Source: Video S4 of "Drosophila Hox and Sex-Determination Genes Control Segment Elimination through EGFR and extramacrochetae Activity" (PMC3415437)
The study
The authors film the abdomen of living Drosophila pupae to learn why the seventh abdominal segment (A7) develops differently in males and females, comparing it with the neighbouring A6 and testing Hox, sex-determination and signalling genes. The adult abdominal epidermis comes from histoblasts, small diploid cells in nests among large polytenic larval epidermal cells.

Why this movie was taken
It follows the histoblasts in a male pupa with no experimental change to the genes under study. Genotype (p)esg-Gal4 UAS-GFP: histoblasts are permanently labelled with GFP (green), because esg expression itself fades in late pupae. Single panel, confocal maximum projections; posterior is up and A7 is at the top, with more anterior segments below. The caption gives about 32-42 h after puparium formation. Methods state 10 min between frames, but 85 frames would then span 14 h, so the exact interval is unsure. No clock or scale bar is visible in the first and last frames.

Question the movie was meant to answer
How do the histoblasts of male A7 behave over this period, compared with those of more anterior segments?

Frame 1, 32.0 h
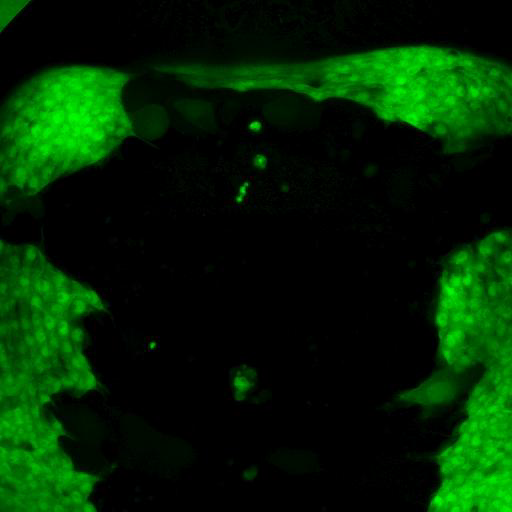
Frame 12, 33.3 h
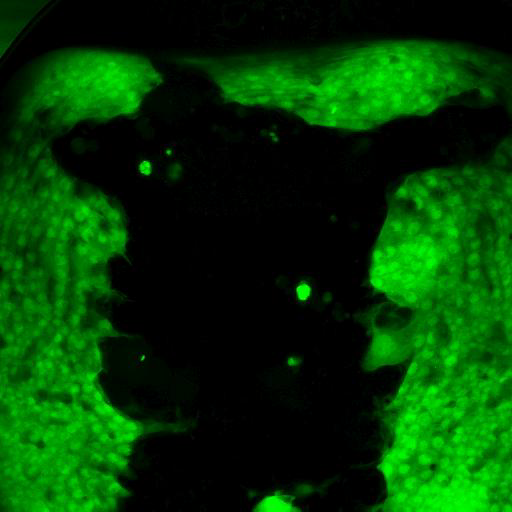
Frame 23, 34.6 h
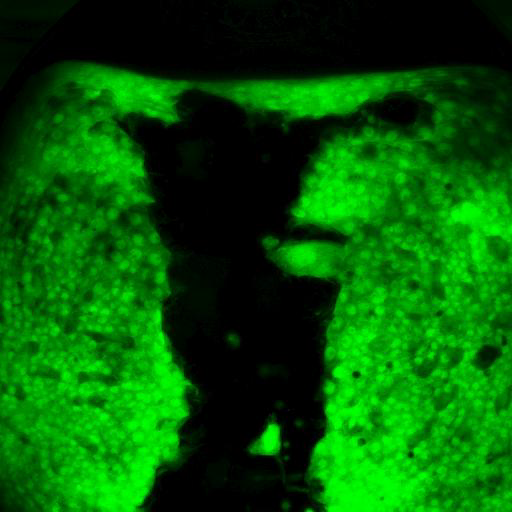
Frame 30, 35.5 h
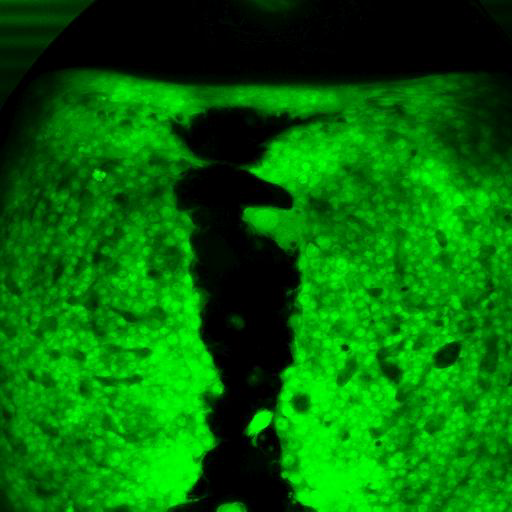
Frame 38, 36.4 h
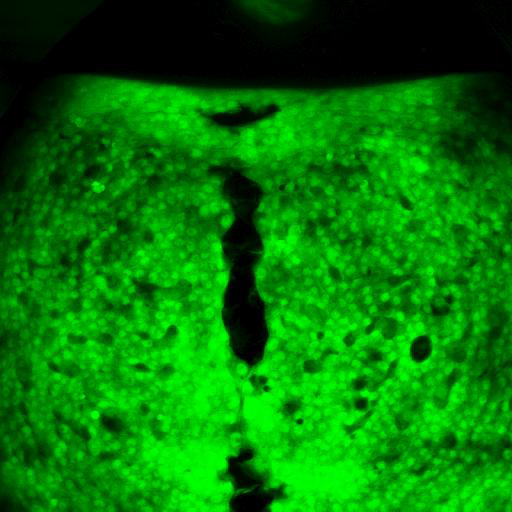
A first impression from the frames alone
Male A7 flattens to a thin transverse strip before and during closure, starting well before the period in which delamination is reported. Seen: A7 is a deep flank sheet at 32.0 h. It loses much of its anterior-posterior depth by about 34.6 h, while larval territory is still open, and shortens further until about 39 h. Its cells are drawn out left to right, while the sheets in front widen and keep rounder cells. Background: the companion side view shows labelled cells below A7 only at about 38-44 h. Inference: A7 reduction may begin with shape change, compression or rearrangement, and cell removal may come later. The early phase could even prime the extrusion. Curving out of view and earlier hidden cell loss remain possible.

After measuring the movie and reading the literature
Vanishing male segment narrows; cause untested
In one filmed male fly pupa the last abdominal segment clearly narrows to a strip before its two halves finish meeting, but no depth data from this animal show whether its cells are being squeezed, tilted out of view or already sinking beneath the surface, and the paper itself shows the narrowing as part of the segment's elimination.

The test that would decide this finding, depth-resolved tracking of A7 cells in frames 1-23, cannot be run: only projections are released. The cause of the narrowing is therefore open, and everything below about this movie concerns one animal.

What is seen is real. The hindmost labelled band shrinks to a strip while larval territory is still open. On the right, maximum depth falls from 88 px in frame 9 to 52 in frame 23, and projected area halves from about 17,000 px (frames 1-11) to 8,500 (frame 23). On the left there is no plateau: depth falls from frame 1, 100 to 72 px by frame 11. The right lobe also slides towards the midline, so single columns mix movement with shrinkage. Cells are drawn left to right from the first frame, but this does not grow with time, so progressive stretching is not confirmed.

The first reader's claim that this happens well before delamination rests on an uncertain clock. The authors' stills of the same movie put frame 23-24 at 38 h, not 34.6 h. Yet their labels imply uneven spacing. At the 10 min stated in Methods the halving falls at about 33.7-35.7 h, before the reported 36-45 h elimination. Only one of three possible clocks brings it to 35-38 h. Stage helps a little: A7 cells lie below the surface with the midline still open in two section images (Figs 2D, 3F) and perhaps by frame 5 of side-view S9. These match the end of the halving or later. They show overlap of delamination with closure, not what happens in frames 11-23.

Geometry is a serious rival. One section shows A7 on a steep shoulder and A6 nearly flat, so projection should shorten A7. Flank A6 cells are elongated the other way in the two frames measured, as tilt would give. Flow shows the band converging, but flow is unreliable beside a sharp edge.

Other movies give weak support. Control S8 shrinks and myosin-inhibited S7 mostly does not, one movie each, but the masks include larval and blood cells, and some S7 columns also shrink.

I favour overlapping elimination, spreading and tilt (about 60%). A distinct early reshaping step is possible but unproven. The source paper already displays this narrowing as progressive A7 elimination (Fig S2A); what is left as new is a one-animal measurement of its early course.

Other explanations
Not mutually exclusive.
(a) Tilting or rolling over the shoulder as a major part of the loss, about 35%. For: tilt in Fig 2D (1 image); elongation already in frame 1; perpendicular elongation of flank A6 in 2 of 2 frames measured. Against: near-edge texture moves with the edge (biased measure).
(b) In-plane convergence by shape change or neighbour exchange before cell loss (the first reader's view), about 25%. For: convergence in the flow; medial shift with flat area in 1 of 2 lobes; 2 of 3 clocks place the halving before 36 h. Against: elongation does not grow; the other lobe has no plateau; no tracking.
(c) Hidden delamination already from about 32 h, about 25%. No released data test it.
(d) Bleaching, saturation or threshold artefact, under 5%: A7 mean GFP stays 105-117 in frames 1-25.
Myosin contrast, weak for all: S7 depth at x 340 is 148, 150, 155 px (frames 1, 7, 13), then no border; but x 370 falls 166->127, x 90 132->119, and its rear edge also retreats 3-17 px, while x 120 rises 127->149. S8 at x 340 falls 134->10, x 120 117->7, x 150 129->69. These masks include bright larval cells and blood cells, and S8's bright area itself falls 16.9k->2.8k, so much of its drop is larval-cell loss.

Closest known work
Nearest: PMC3415437 (opened; source), same movie and same narrowing, attributed to extrusion. Left as new: only the depth and area curves before closure, from one animal. PMC3314956 (opened): larval cells change shape and migrate posteriorly, then dorsally, before dying; same kind of motion during closure, different cells and segment (A2, A3 named). PMC10937369 (opened): male terminalia atlas; returned passages concern A8-A10, not A7. Not opened, search results only: PMC8967408, PMC7132776, PMC4682055. Reference 15 of the source, on male A7 loss, was not found among open papers.

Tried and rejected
Optical flow to separate roll-over from compression: inconclusive, biased at the edge. Texture tensor: no growing elongation. Combined band and S5 script crashed after two frames, so S5 is by eye: left-right drawn cells near the rear edge around frames 36-44, and again at frame 90 when the paper places A6 there, which suggests such shapes are not unique to A7. S7/S8 green masks are contaminated. other10 could not be viewed. S11 opened but not inspected. A7 depth after frame 27 dropped. No calls remained for further tests during the final check.

